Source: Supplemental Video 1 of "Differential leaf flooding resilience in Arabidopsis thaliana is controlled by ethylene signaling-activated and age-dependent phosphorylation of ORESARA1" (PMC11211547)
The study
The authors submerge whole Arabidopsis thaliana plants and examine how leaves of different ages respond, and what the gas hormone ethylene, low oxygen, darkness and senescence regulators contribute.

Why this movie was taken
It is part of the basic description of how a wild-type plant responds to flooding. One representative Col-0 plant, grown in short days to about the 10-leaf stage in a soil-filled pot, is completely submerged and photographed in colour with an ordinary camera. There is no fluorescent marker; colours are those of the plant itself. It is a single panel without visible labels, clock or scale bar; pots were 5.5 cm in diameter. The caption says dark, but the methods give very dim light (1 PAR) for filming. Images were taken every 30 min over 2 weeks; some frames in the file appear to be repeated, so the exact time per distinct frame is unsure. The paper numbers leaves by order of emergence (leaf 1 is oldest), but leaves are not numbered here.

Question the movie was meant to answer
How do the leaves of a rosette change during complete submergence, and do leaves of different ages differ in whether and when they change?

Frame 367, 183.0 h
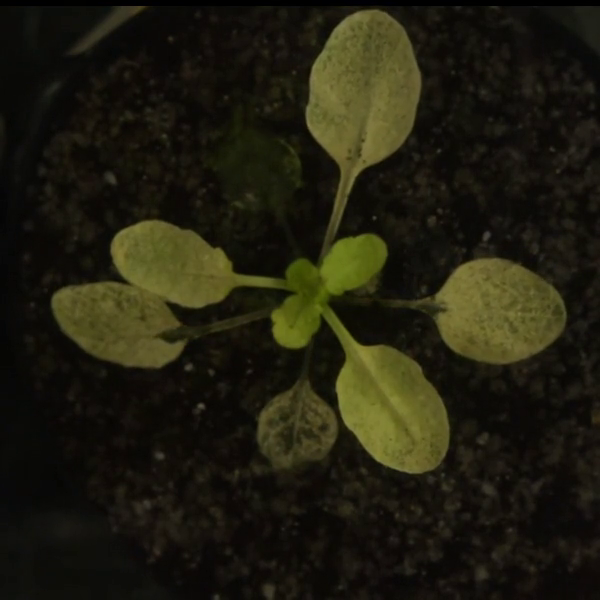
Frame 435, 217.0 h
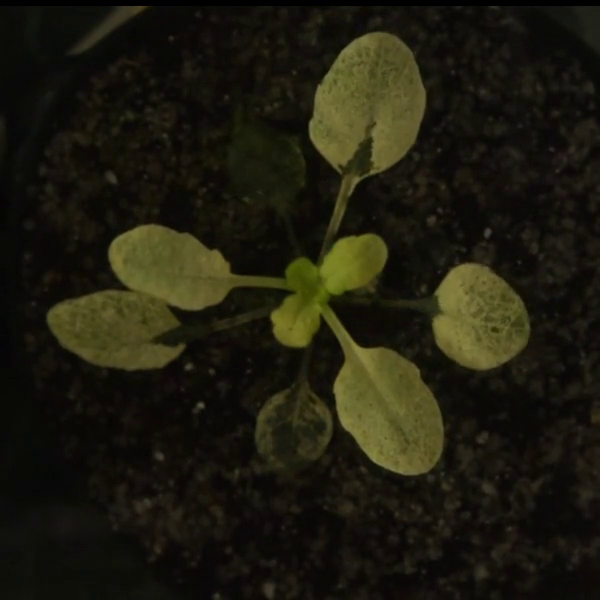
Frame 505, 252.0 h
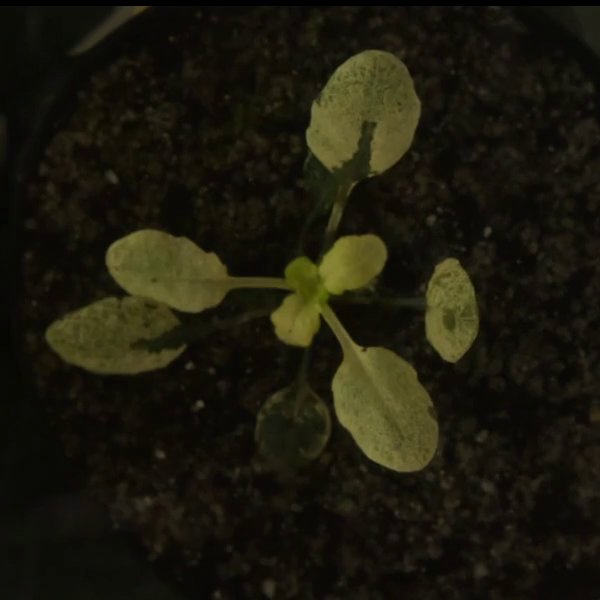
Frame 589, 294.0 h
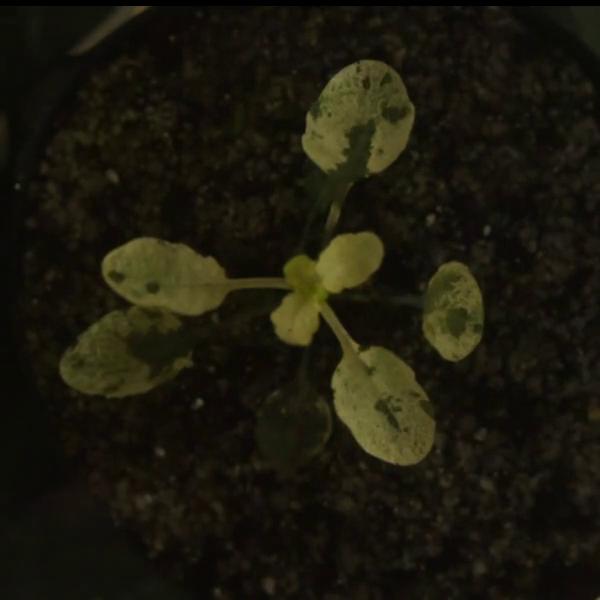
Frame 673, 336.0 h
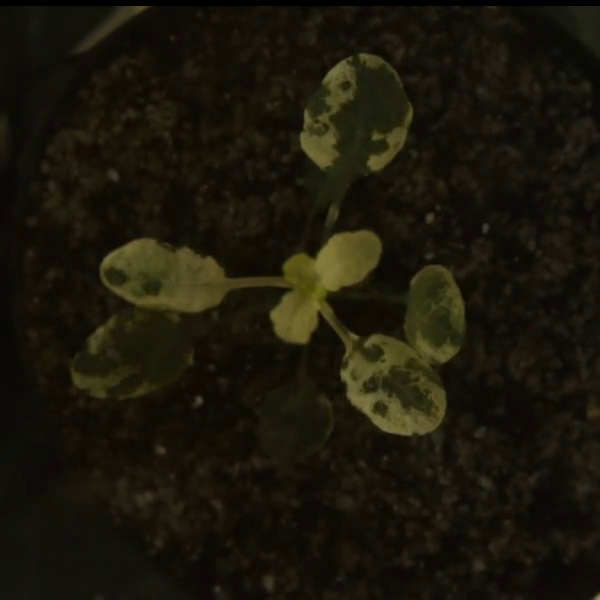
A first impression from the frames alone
Tissue collapse follows the inferred leaf age more closely than chlorophyll loss does. Seen: water-soaking starts in the right-hand elongated and large rounded leaves at about 150 h, in the largest blade at about 178 h, and spreads in the two intermediate leaves from about 250-270 h. At 336 h its extent falls from nearly complete in the first two, through the largest blade, then the probable leaf 6, to a few spots in probable leaf 7 and none in the central leaves. Probable leaf 6 paled after leaf 7 but collapses much further; the largest blade was at least as pale as the right-hand leaf by about 124 h yet collapsed later. Thus paling rank does not predict collapse rank. Inference: membrane failure may track an age-related property such as reserves or membrane stability, while chlorophyll breakdown responds to another trigger.

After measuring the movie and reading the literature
Younger flooded leaves survive longer after yellowing
In two flooded wild-type plants the time between a leaf yellowing and turning water-soaked was not fixed and was mostly longer in younger leaves, but there were clear exceptions, only two plants were filmed, and the cause was not tested.

A submerged leaf first loses its green, then turns dark and translucent. The first reader proposed that the second event follows leaf age more closely than the first. The proposed cause, reserves or membrane stability, was measured in neither movie and stays untested. Strict age order of collapse also failed in the second movie.

The described events are there. Figure 1A shows this plant with printed leaf numbers, confirming the ages. Dark patches begin near 150, 154, 178, 245-250 and 250-260 h in leaves 3 to 7. By 336 h these leaves had lost 0.74, 0.86, 0.70, 0.35 and 0.18 of their bright area; leaf 3 is confounded by folding. Leaf 6 yellowed about 13 h after leaf 7 yet collapsed further. But yellowing ranks final collapse as well as age does (rho 0.93-0.94 against 0.94), so this plant cannot choose between them. Leaves 1 and 2, nearly the same age, collapsed about 100 h apart.

A narrower claim survives: the delay between the two events is not fixed and is usually longer in the younger leaf. In the main plant this holds in 10 of 10 pairs of leaves 3-7 by first patch, and 9 of 10 by 25% area loss. Leaf 2 collapsed largely green; leaf 1 did not have an unusually short delay.

In the second movie's wild-type plant, 12 of 15 pairs of leaves 3-8 agree. Seven of eight leaves yellowed within 94-102 h but half-collapsed between 101 and 193 h. Age against delay gives rho 0.85 (p 0.007, eight leaves), only 0.66 (p 0.09) without leaves 1 and 2. Collapse time itself follows age in just 9 of 15 pairs, and leaf 8 failed early from one round lesion. In the one ore1-1 plant, 10 of 15 pairs agree and leaf 6 collapsed before leaves 3, 4 and 5. Leaf numbers here are inferred from the leaf spiral.

So, in two Col-0 plants, a fixed delay is not compatible with the data. Shared control at variable speed, chlorophyll-product toxicity in leaf 2, and local injury at petiole bases or spots remain open.

The paper reports the age gradient of death and endpoint chlorophyll and ion leakage, as concordant; I found no per-leaf delay in Figures 1-2, S1-S2 or the text read. Faster death of old submerged leaves and cell death with retained green in dark, wet plants are published. What remains new is the unequal delay itself. Numbered time courses with ion leakage in about ten plants would settle it.

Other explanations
1. One senescence programme whose overall speed scales with age (collapse is simply late senescence). FOR: paling and final loss correlate at 0.93-0.94 in the main plant. AGAINST: near-simultaneous yellowing but collapse at 101-193 h in plant 2; green collapse of leaf 2. A fixed delay is not compatible with the eight leaves of plant 2 (delays about 6-94 h); shared control with variable speed is. About 0.4; overlaps with the preferred view.

2. Toxicity of a chlorophyll breakdown product (pheophorbide a) killing the oldest leaves while green. FOR: reported in old leaves of intact plants kept dark in wet soil (PMC8394709); fits leaf 2. AGAINST: leaves 3-7 collapsed after full yellowing; leaf 1 yellowed first; not measured here. About 0.3, for leaf 2 only.

3. Local or physical causes: soil contact, tilt, petiole failure, wounds, microbes. FOR: leaves 3-5 fail from the petiole/blade base, leaves 6-7 from blade spots; leaf 8 of plant 2 failed from one round spot; same-age leaves 1 and 2 differ by 103 h. AGAINST: does not predict the delay trend in two plants. About 0.4 as a contributor.

4. Air spaces filling with water without membrane failure. Colour images cannot separate this. About 0.2.

5. Imaging artefact (threshold, folding, colour drift). Affects the leaf 3 and leaf 4 area curves, not the directly visible patches. About 0.05.

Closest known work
Nearest: PMC11211547 (source, opened): same plant; age gradient in death, endpoint chlorophyll and ion leakage. It does not separate the timing of yellowing and collapse.

PMC13591405 (opened by passages): submerged Arabidopsis, leaf 3 versus leaf 7; old leaves die faster, leaves 1-2 fastest; near-death old and young leaves have similar transcriptomes, differing in the time taken. bzip28/60 mutants had unchanged chlorophyll but poorer new-leaf formation. No yellowing-to-collapse delay in the passages read.

PMC8394709 (opened): intact dark plants in wet soil show cell death with green retained in old leaves, linked to pheophorbide a. Same: death separated from degreening. Differs: no submergence and no age-graded delay.

PMC4517869 (title and opening only): EIN3 and ORE1 activate chlorophyll breakdown genes.

Left as new: only the per-leaf, unequal delay between yellowing and water-soaking, mostly longer in younger leaves, in two filmed Col-0 plants.

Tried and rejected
Rejected as stated: 'paling rank does not predict collapse rank' (rho 0.93-0.94 in leaves 3-8). Not upheld: pure age order of collapse in movie 2 (9 of 15 pairs in Col-0; ore1-1 leaf 6 first). Unreliable measures: leaf 3 area (folding), leaf 4 10% crossing (dim leaf near threshold), a single fixed threshold in movie 2 because yellowing brightens leaves past it, replaced by thresholds 40, 44 and 48. First-patch times are by eye from frames 6-20 h apart, not blinded. Leaf numbers in movie 2 are inferred from spiral angle (steps 209-234 degrees in Col-0, 199-245 in ore1-1); in the main plant the same spiral (197-240 degrees) fits the printed numbers. Partial correlations in a check were not relied on (6-8 leaves, one censored). Could not be run: ion leakage, viability, sugars, more plants.

